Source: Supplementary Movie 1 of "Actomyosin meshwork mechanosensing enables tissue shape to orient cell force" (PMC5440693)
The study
The authors change the shape of the contracting ventral tissue, or of the whole embryo, in living Drosophila embryos at gastrulation, and examine cell shape, myosin and tissue tension.

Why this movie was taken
It compares the period of ventral furrow formation in three stacked panels, labelled in the frames. Top: Ctr-RNAi (control, Rh3 knockdown). Middle: Spn27A-RNAi, maternal knockdown of an inhibitor of ventral fate, used to widen the ventral domain around the circumference. Bottom: Fat2-RNAi, knockdown in the mother's ovarian follicle cells, used to make rounder eggs. Magenta is Gap43::mCherry (cell membranes); green is sqh::GFP (myosin II). Both are maximum-intensity Z projections of the apical signal. The paper's face-on figure views are ventral with anterior left; this is probably true here too. Each panel has its own clock in minutes, starting at 0 and reading 10, 19 and 15 (top to bottom) in the last frame; whether the panels play at the same rate is not stated. No scale bar is visible.

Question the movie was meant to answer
How do the cells and tissue on the ventral surface change over time in each condition, and do the three differ?

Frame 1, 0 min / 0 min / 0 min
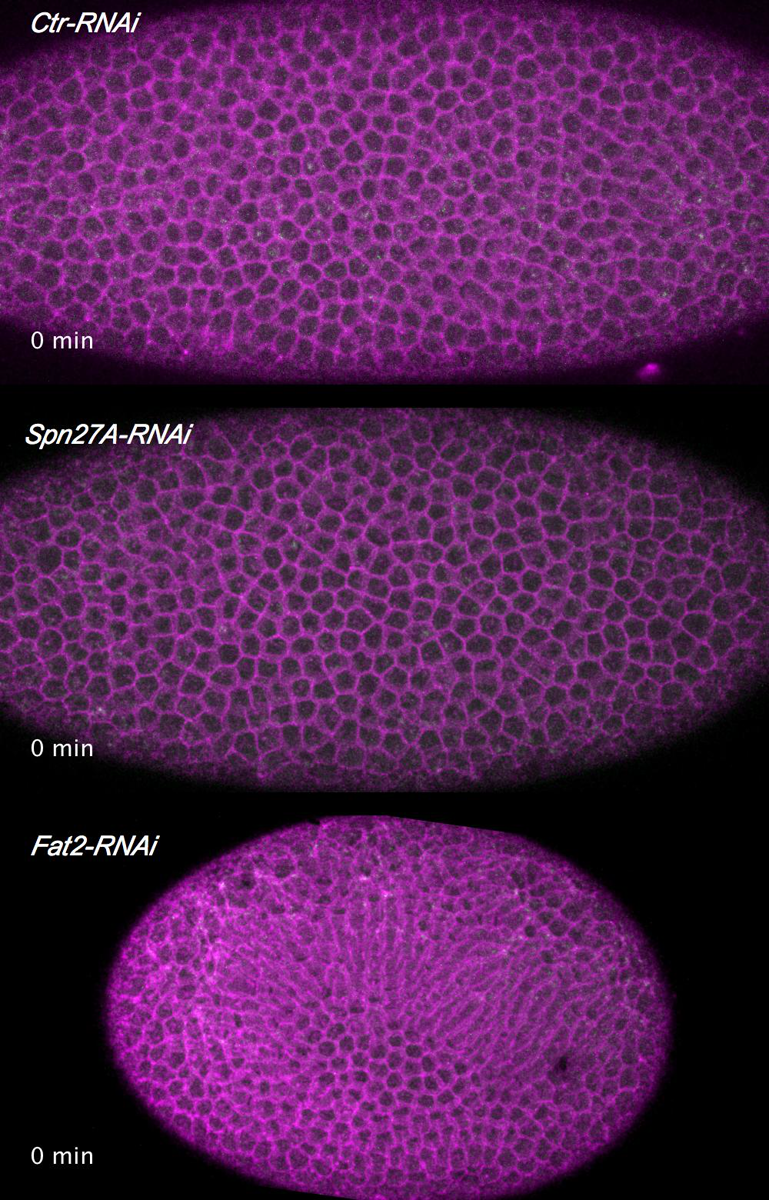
The ventral epithelium of each embryo is a single sheet of cells that has not yet begun to fold. Normally, a ventral peak of Toll signalling drives Dorsal into nuclei and turns on Twist and Snail in a band of future mesoderm. Fog signalling and RhoGEF2–Rho1–Rok then assemble actomyosin across the cell apices. Its pulses shrink those apices, and adherens junctions link the cells' pull into tissue-wide tension that helps fold the band inward. In wild type, the long, narrow band constricts mostly across its width, leaving apices stretched head-to-tail.

The experiment asks whether that directionality depends on geometry. Losing the serpin Spn27A derepresses the protease cascade upstream of Toll, widening the contractile domain; maternal Fat2 loss blocks egg elongation, giving the visibly rounder embryo.

Control and Spn27A cells have similar-sized, roughly isotropic polygonal apices, with sqh::GFP only in faint specks, so no contractile domain is yet distinguishable and the wider fate domain cannot be seen. The Fat2 embryo also lacks a furrow or a continuous myosin band, though scattered brighter spots lie peripherally. Its radiating streaks are probably lateral membranes projected from a curved surface, so I would not read them as stretched apices.

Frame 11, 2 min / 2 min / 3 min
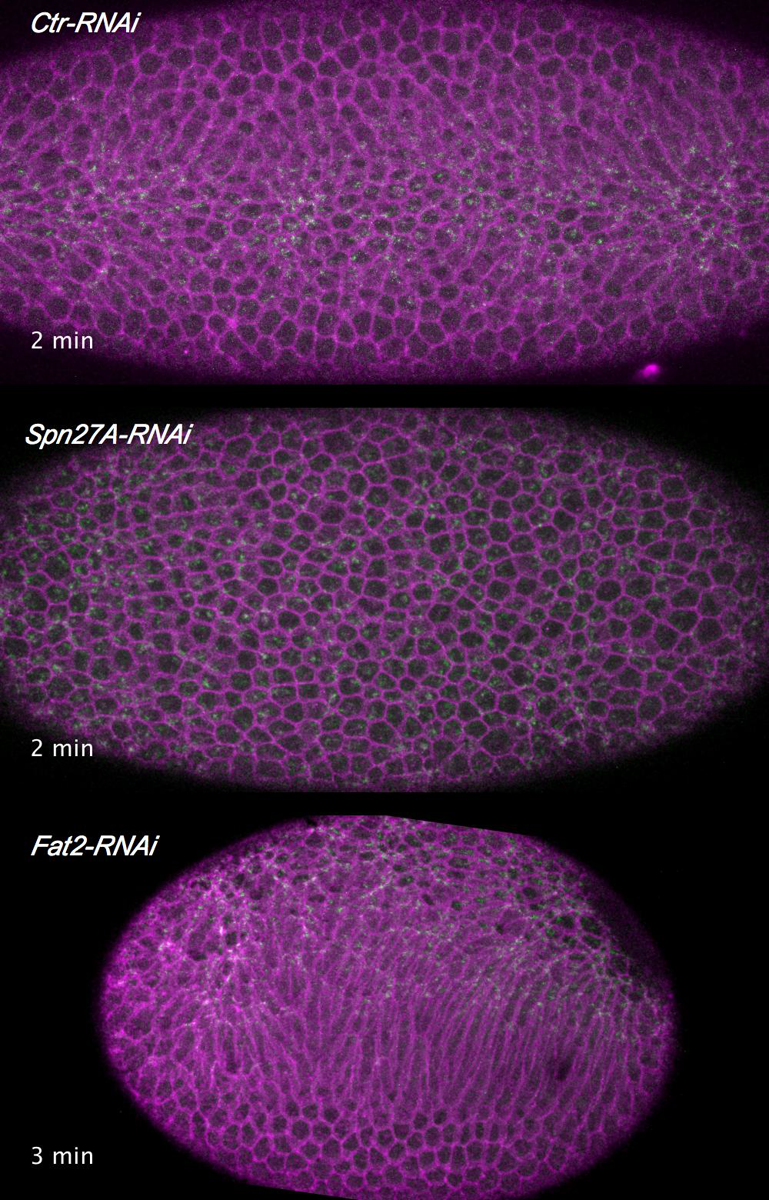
Apical contractility is switching on in all three embryos, and the myosin now reveals each domain. Control cells gather sqh::GFP foci over a band along the ventral midline, where apices are beginning to shrink; cells on both flanks lengthen toward it, so tension is already reaching non-constricting neighbours. Rho1–Rok signalling downstream of Twist and Snail probably drives this medioapical recruitment.

Spn27A cells acquire myosin spots across almost the whole visible width, consistent with expanded ventral fate. Their apices remain near-isotropic with no stretched flank, perhaps because neighbours pulling equally balance one another, or because force is still low.

The Fat2 embryo's myosin strengthens toward one side, suggesting that its ventral midline is rolled away from the viewer. Round cell outlines near the centre give way to long profiles aligned toward that zone. This corrects my first reading: the streaks probably include real stretching of flanking cells, although tilted lateral membranes may add to them in projection.

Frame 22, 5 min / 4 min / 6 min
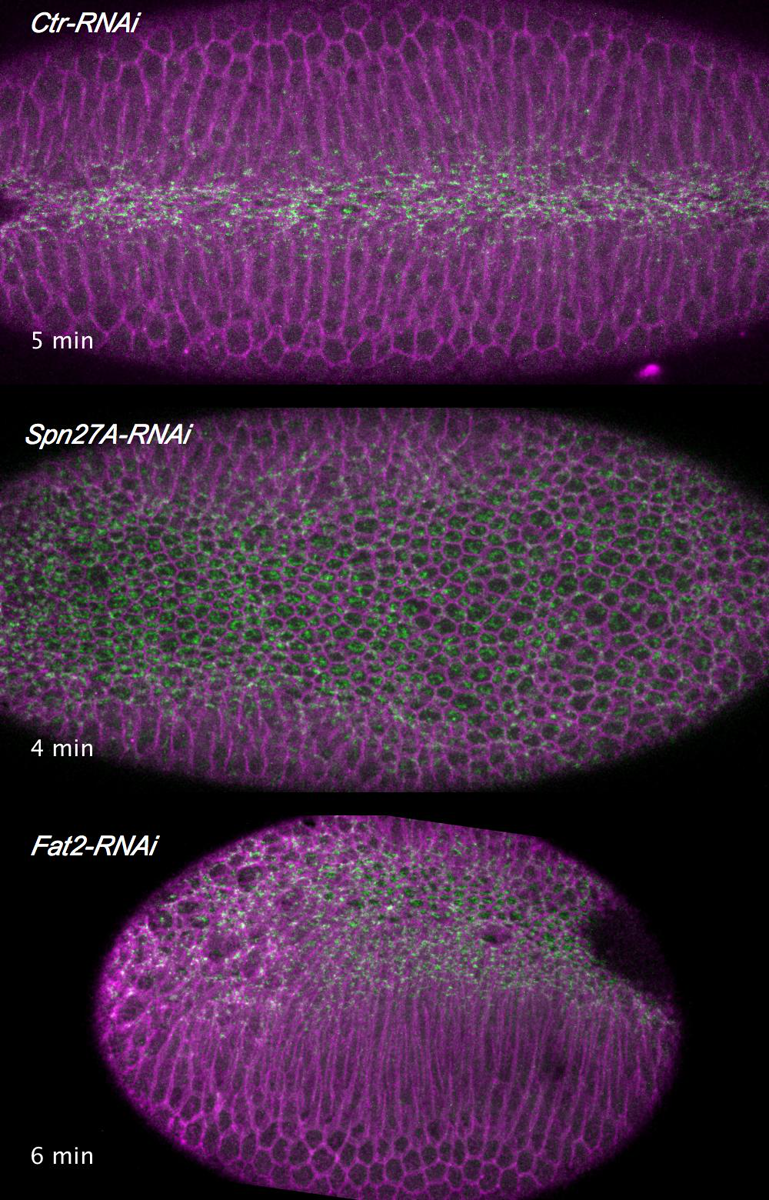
Contraction is now reshaping the tissue, and the three geometries diverge. The control mesoderm collapses across its width, to about 40% of the start, while losing only about 7% of its length. Its sqh::GFP foci line up into short head-to-tail strands in a narrow midline band of flattened apices, and several rows of flanking cells stretch toward it. The flanks probably yield, while contractile neighbours along the midline pull against each other and resist shortening.

Spn27A cells shrink along both axes: in projection the patch loses about 40% of its width and 17% of its length, most strongly toward the presumed anterior end, and apices stay fairly round. Their myosin does not join into strands but gathers as crescents or small rings inside each apex. Cells at the lateral margins now elongate toward the domain. The wide patch therefore does transmit tension, so low force or perfectly balanced pulling no longer explains the earlier lack of stretched flanks. More even resistance along both axes probably keeps the apices round.

The Fat2 embryo's myosin fills a broad band that also shortens along both axes, by about 40% across and 23% lengthwise, with many apices still rounded. Its near flank is strongly stretched, and short stretched profiles now appear on the far side too. A depression deepens at one end, but I cannot tell whether it is furrow.

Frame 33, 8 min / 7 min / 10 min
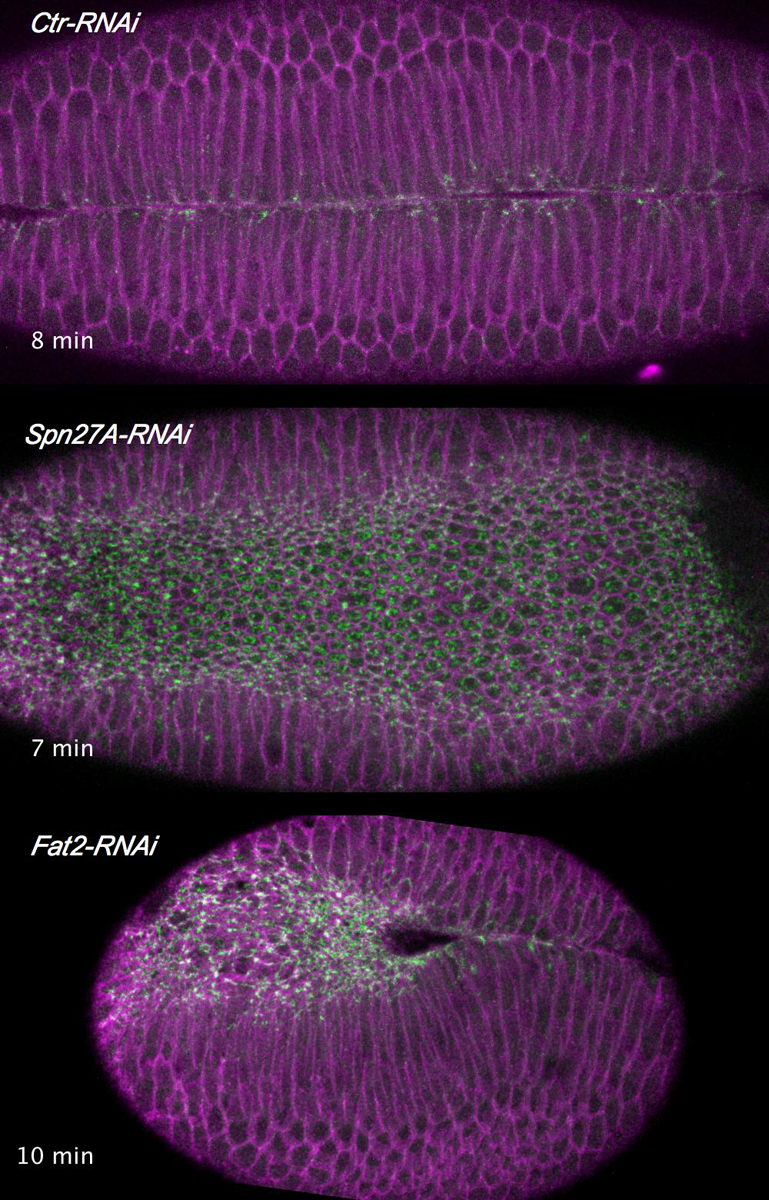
The control tissue has switched from constricting to folding. Its myosin-rich band sinks at both ends first and along the middle last, until stretched flanking cells from the two sides meet at a thin midline seam. Most sqh::GFP vanishes as the constricted apices are carried below the projected surface, so its loss need not mean myosin has disassembled. Tension along the long axis probably helps by pulling the curved band inward.

Spn27A cells stay at the surface and remain fairly round. Myosin in many apices now forms a ring or broken ring around a dark centre, as expected if each apex is pulled similarly from all sides. The domain narrows by about another 14% as flanking cells lengthen, but it stops shortening and even lengthens slightly toward the presumed posterior. That end now drops out of view behind a myosin-rich edge, perhaps curling inward as a cup, yet no midline furrow forms.

The Fat2 depression now reads as the furrow's mouth. It lengthens beside a myosin-bright lip, then the flanks close rapidly from that end, leaving a gap where the furrow meets a still-exposed, compacting contractile patch. A rounder egg can therefore still furrow, but here unevenly along its length; the tilted view may exaggerate that.

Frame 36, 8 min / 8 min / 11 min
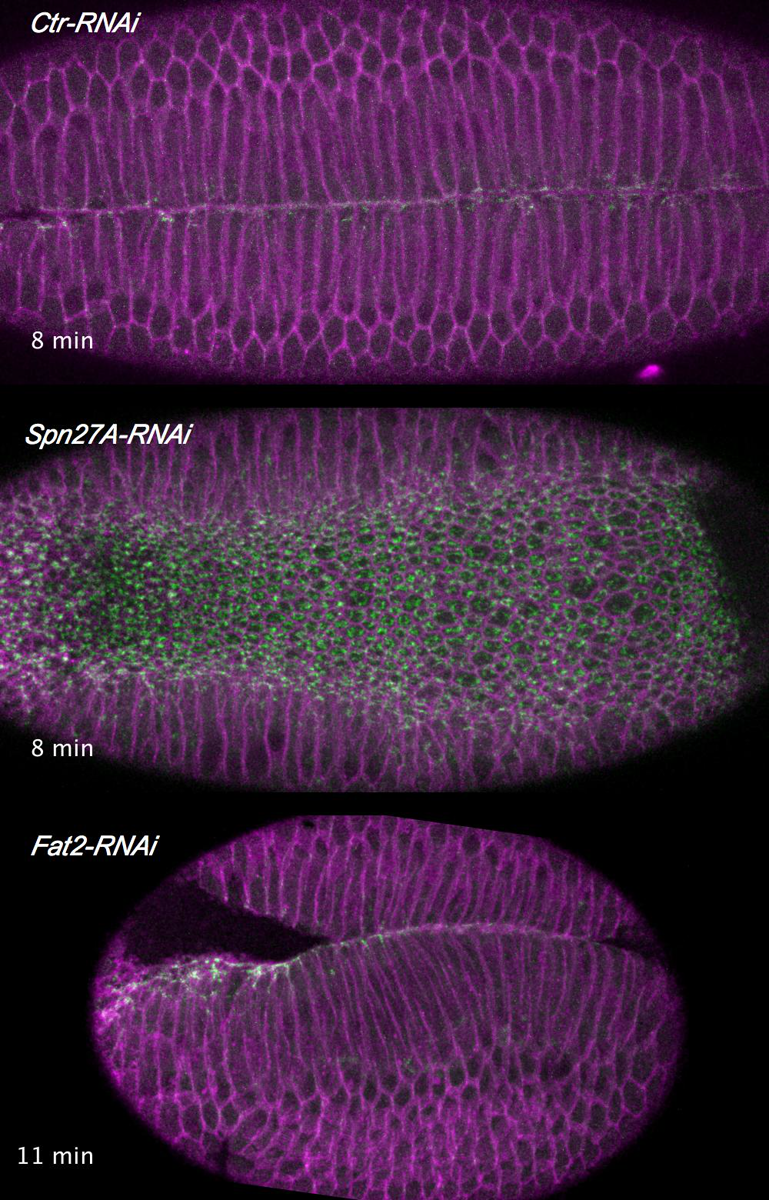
The Fat2 embryo now folds in the contractile patch that had lagged behind, so its uneven furrowing was a delay along the axis, not a local failure. Within about a minute the furrow's mouth travels toward the presumed anterior end. The patch sinks ahead of it, and the stretched flanks meet behind it, lengthening the seam. Only a strip of myosin-rich apices remains exposed along the near lip. So fast a collapse probably reflects tension already built up in the compacted patch, helped by pull from the part already folded, more than newly recruited myosin. The dark gap is probably tissue below the projected depth, not a tear, because closed seam follows it.

Control flanks close the last midline opening, leaving only sparse sqh::GFP along the seam.

Spn27A cells remain mostly exposed and rounded, with dense medioapical myosin. Their smallest apices, near the presumed anterior end, begin to dim as if dipping, and the posterior edge retreats slightly. The tissue may therefore be bending at its ends, but still without a midline furrow.

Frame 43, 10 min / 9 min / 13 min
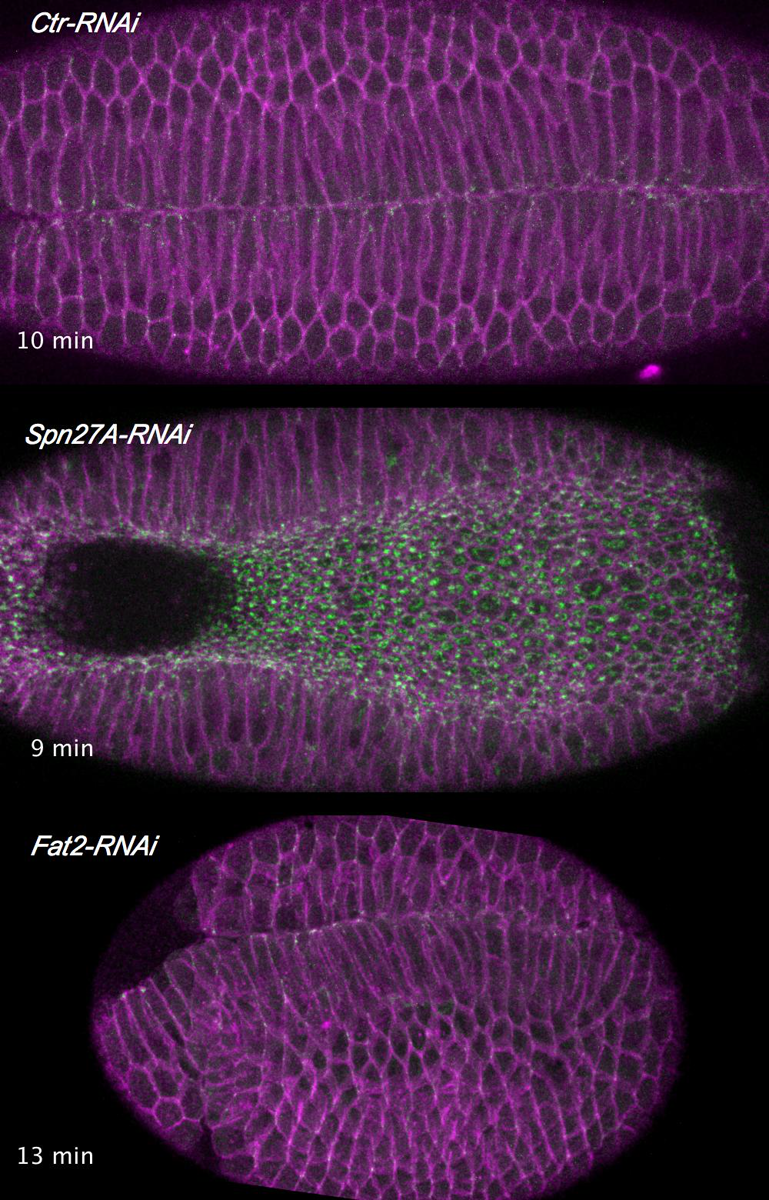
The Spn27A tissue now invaginates, but locally: its most constricted apices, near the presumed anterior end, sink as a group and leave an oval pit that deepens and spreads toward the middle over about a minute. Myosin-bright apices rim the pit and the flanks stretch toward it, while the rest of the wide domain stays exposed with fairly round apices. There the rings of medioapical sqh::GFP draw together, and many cells now carry one compact spot, as if each apical network were contracting toward its own centre. More balanced tension probably favours this cup over a midline crease. The posterior edge shifts slightly outward, so the retreat I described did not continue.

Control flanking cells meet along the full seam and grow shorter and wider, bringing polygonal cells nearer the midline. Stretch is probably easing because the mesoderm is now inside.

The Fat2 embryo internalises its last exposed myosin-rich strip. Its flanks close further and far-side cells regain polygonal outlines, though a gap persists at the anterior end. A crease crossing the near flank there is probably the cephalic furrow, a separate fold.

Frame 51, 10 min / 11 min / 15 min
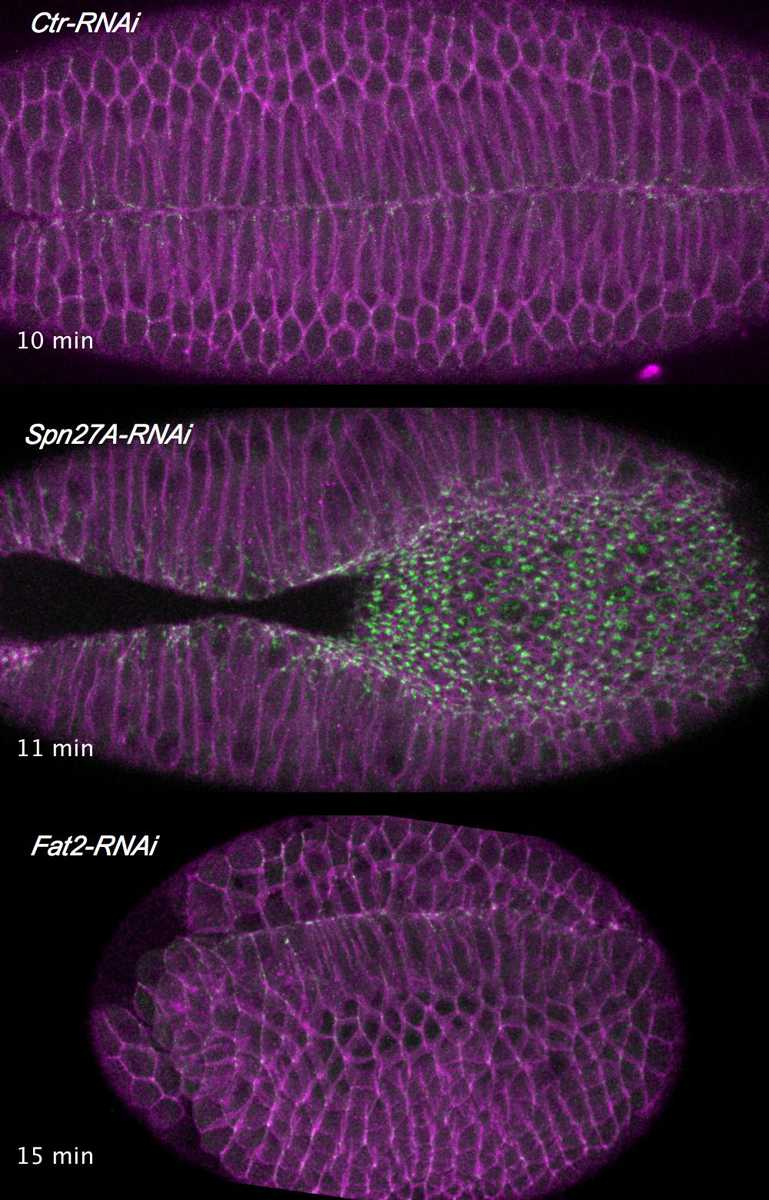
The Spn27A pit is turning into a partial furrow. It first swallows the small apices at its presumed anterior edge and lengthens toward the middle. Then, in roughly the last minute, its sides swing inward and nearly meet at a waist, drawn together by long flanking cells. This weakens my contrast between cup and midline crease: the wide domain starts as a pit, but where its apices have sunk the flanks can converge much as in control. Probably, internalised tissue no longer holds the sides apart. The posterior domain still does: its apices stay exposed and fairly round with strong medioapical sqh::GFP, so folding is delayed there, not for lack of myosin.

In the Fat2 embryo, flanking cells shorten and widen beside the seam, consistent with stretch easing after internalisation. The presumed cephalic furrow deepens as large, rounded cells roll over its trunk-side lip, while the anterior gap stays open.

The control recording is held at 10 min, so its stillness says nothing about the tissue.

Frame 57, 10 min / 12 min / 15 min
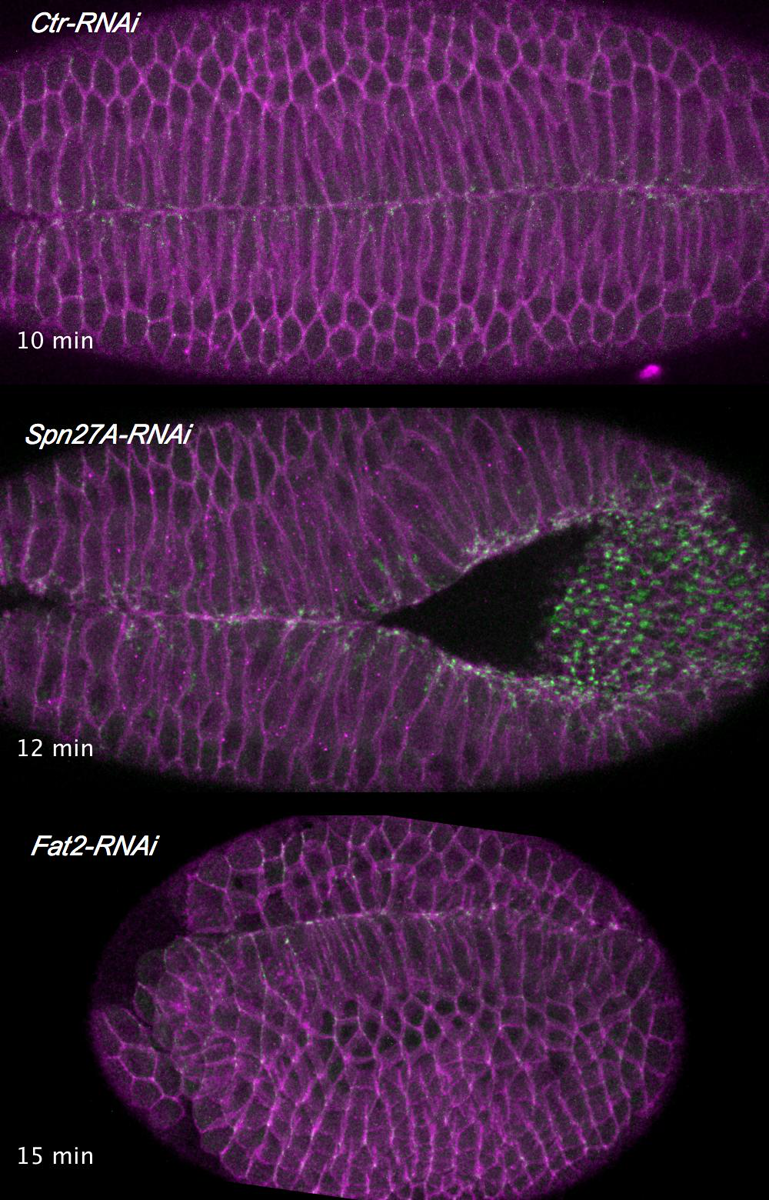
The Spn27A embryo is now internalising its wide contractile domain as a wave that travels toward the presumed posterior end. Flanks first touch at the waist. The seam then zips from there both ways, nearly closing the anterior opening and chasing the pit, whose far edge keeps sinking fresh tissue. One large, weakly constricted cell stays almost in place until that edge reaches and swallows it, so apices go under one after another, rather than the patch sliding back as a block. They keep bright medioapical sqh::GFP until they sink, so its loss there is probably loss from view. Each sunken row probably pulls on the next and frees the flanks behind to converge.

The posterior delay I noted is therefore shortening, and a midline seam like control's forms behind the pit, but sequentially and only along part of the axis: nearly a third of the visible length is still exposed contractile patch. Polygonal lateral cells come into view beside the new seam as tissue is drawn toward the midline.

The Fat2 panel, like control, is now held on its last image.

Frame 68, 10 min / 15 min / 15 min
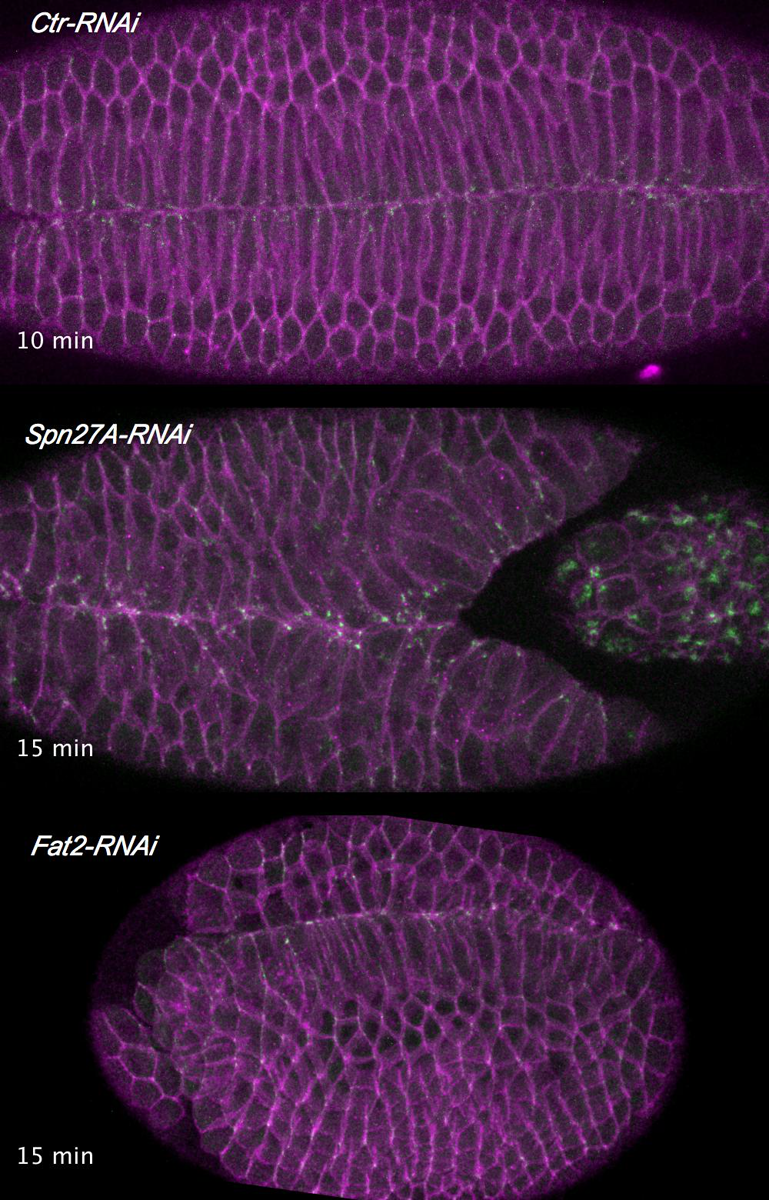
The Spn27A furrow loses momentum before it takes in the whole domain. In the first minute the pit keeps swallowing apices while the seam zips quickly behind it. The seam then creeps, and the pit's far edge reverses, giving back nearly all the ground it had just gained.

The contractile patch is not spreading toward the seam. Its myosin spots travel the other way, toward and around the posterior pole, by one to two starting cell widths in under a minute and a half. Larger apices with fewer, coarser sqh::GFP clumps meanwhile appear from the pit side. Cells that lay below the projected surface, some perhaps swallowed earlier, are therefore coming back into view and enlarging. A pull from the posterior is a plausible cause, since wild-type midgut invagination and germband extension move tissue this way, but neither is directly visible here. Myosin stays strong in the patch, so lack of contractility does not explain the reversal.

Deep clefts open along both sides, where the flanks' myosin-rich lips roll under, leaving the last contractile cells as a rounded island. Flanking cells shorten and broaden beside the closed seam, as in control, and the anterior opening has closed. The control and Fat2 panels remain held.

